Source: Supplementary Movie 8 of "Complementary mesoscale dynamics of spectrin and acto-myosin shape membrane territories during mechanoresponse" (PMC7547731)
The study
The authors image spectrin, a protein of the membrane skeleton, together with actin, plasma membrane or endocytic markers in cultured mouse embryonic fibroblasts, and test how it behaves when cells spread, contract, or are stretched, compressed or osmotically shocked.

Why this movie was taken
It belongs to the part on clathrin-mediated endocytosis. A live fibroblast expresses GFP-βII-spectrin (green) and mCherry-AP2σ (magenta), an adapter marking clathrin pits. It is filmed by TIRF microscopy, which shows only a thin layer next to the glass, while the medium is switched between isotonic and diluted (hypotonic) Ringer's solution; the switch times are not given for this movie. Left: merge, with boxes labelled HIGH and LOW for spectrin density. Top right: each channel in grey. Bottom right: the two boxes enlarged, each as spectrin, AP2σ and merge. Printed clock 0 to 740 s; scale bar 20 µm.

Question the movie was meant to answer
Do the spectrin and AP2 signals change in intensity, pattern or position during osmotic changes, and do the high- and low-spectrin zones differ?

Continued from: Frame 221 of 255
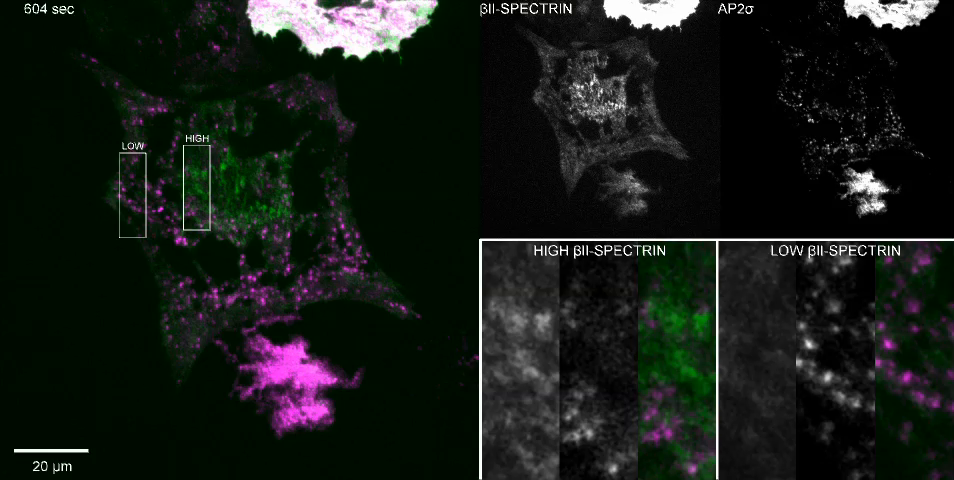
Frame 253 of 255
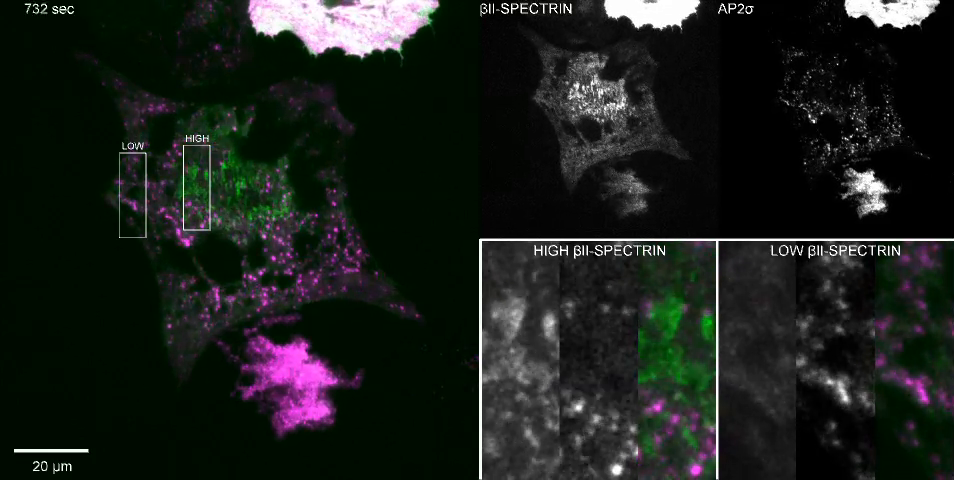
The fibroblast recovers slowly and incompletely after its second shock. The gaps below the central mesh widen further until about 616 s and then shrink to rounder holes as cortex carrying both markers returns, consistent with trapped water draining and membrane touching the glass again. The gaps on the opposite flank of the mesh stay wide.

The sudden sharpening between 632 and 636 s, when blurred AP2 patches resolve into distinct spots, is probably refocusing: it takes one frame and leaves overall brightness unchanged. It should not be read as new pits, and afterwards the number of AP2 spots in the lower HIGH zone stays about level.

Real sorting of spectrin follows. In the HIGH zone it condenses into compact clumps in the upper middle of the zone, while small bright fragments appear in the lower part, where spectrin rises slightly. AP2 spots remain mainly in that lower part, and the few upper ones lie mostly at clump edges. The stretch of dense spectrin between them loses almost all its AP2 spots. The topmost strip, however, is poor in spectrin and also nearly empty of AP2, so sparse skeleton alone is not enough for pits. In the LOW zone, AP2 spots in the diagonal band partly merge into a streak beside a faint spectrin-poor gap.

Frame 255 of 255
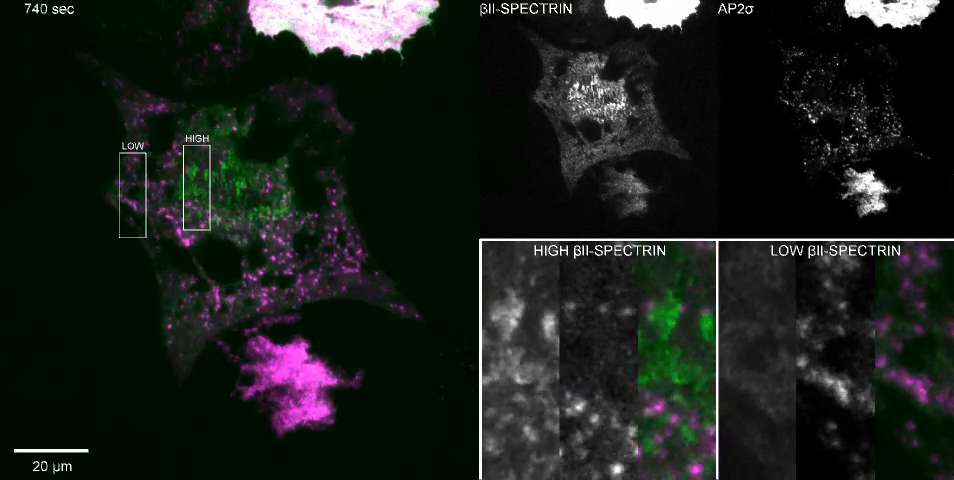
The fibroblast's cortex does not visibly change over these last 8 s, so the recording ends with recovery incomplete. In the HIGH zone, βII-spectrin stays condensed in its clumps, the few AP2 spots there keep their places at clump edges, and the lower spots persist with only slight brightness differences. The LOW zone's AP2 streak holds, as do the large gaps around the central mesh.

After two dilutions, the skeleton has not returned to its fine baseline mesh, probably because spectrin and actin rearrange more slowly than the membrane settles. AP2 sites remain in both zones. Inside the HIGH zone they are nearly absent from the dense spectrin in the middle and frequent in the thinner, fragmented skeleton below. Yet the topmost strip has the least spectrin and hardly any AP2. Local segregation is therefore only part of the pattern, and it does not show that spectrin blocks pits: a third factor, such as contractile actin or membrane height, could arrange both.

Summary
The fibroblast's ventral cortex holds an elastic βII-spectrin skeleton and clathrin pits that AP2 helps assemble at the membrane. In isotonic medium (0–144 s), AP2 sites turned over individually while spectrin stayed enriched centrally, with dark gaps beside the mesh. By 156 s, the first view after dilution, both markers had brightened in the centre (spectrin by about 60%, AP2 by about 30%) and faded at the edges, and the gaps had filled. This probably shows swelling pressing the central membrane onto the glass. The brightening faded within about 12 s and the gaps reopened by 180 s. Spectrin then gathered into thicker strands without a large change in average signal. Return to isotonic medium gave a weaker reverse response by 308 s: the centre dimmed, the edges brightened and the gaps widened, while spectrin formed a radiating focus that lasted to 440 s.

The second dilution (456–588 s) repeated the central brightening, edge fading and gap closure, followed by a deeper fall in both signals and loosening of the focus. Isotonic medium again reversed the pattern by 604 s. At 740 s spectrin lay in compact clumps and large gaps lacked both markers. The cell's overall shape and main adherent corners survived both shocks.

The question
Yes, both markers change in intensity, pattern and distribution. The fast change is a joint central rise and edge loss on each dilution (frames 37–58 and 146–167), with an opposite, smaller change on each return (frames 92–113 and 200–221). Its repetition and opposite directions within one cell favour membrane height over recruitment or focus, though cytosol dilution may contribute. The slow change is spectrin remodelling over tens of seconds (frames 92, 146, 255). AP2 sites mostly keep their places through each switch, and the movie gives no clear sign that pits freeze under load.

The zones differ in degree. On the first dilution spectrin rises by about two-thirds in HIGH and one-third in LOW, which may only reflect distance from the cell centre. The following fall is proportionally similar. Later, HIGH spectrin reorganises strongly and AP2 spots in its upper half fall from about twelve to sixteen at baseline to about five, whereas LOW keeps its diagonal band, partly merged into a streak by 740 s. Dense spectrin comes to hold few pits, but the spectrin-poorest strip at the top of HIGH also loses them. One cell, without pit-lifetime tracking or correction for bleaching and height, cannot show that spectrin controls pits.

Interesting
First, the gaps lacking both markers close on each dilution and widen on each return to isotonic medium. In other fibroblasts, water expelled on return forms ventral domes that collapse when hypotonic medium is reapplied (PMC4490354). Some gaps existed before any shock, so shrinkage did not create them all. Confidence that the membrane moves is fairly high, and that the gaps hold water moderate; interference reflection microscopy with a membrane dye and an extracellular fluid dye would test this.

Second, the spectrin skeleton does not return to its baseline mesh: strands, a radiating focus and clumps follow in turn. The cortex may retain a memory of load, perhaps through actomyosin contraction. I am fairly sure of the changed pattern and unsure of the cause. Imaging actin and myosin, with blebbistatin and unshocked controls, would help.

Third, the AP2-rich patch below the cell, probably a neighbour, grows across the glass but loses half to two-thirds of its AP2 signal at each dilution, then recovers. A thin, weakly attached margin that lifts on swelling would behave this way, as the main cell's corners do. Confidence is moderate for lifting and low for what the patch is; a wider field, membrane dye and clathrin co-imaging would help.

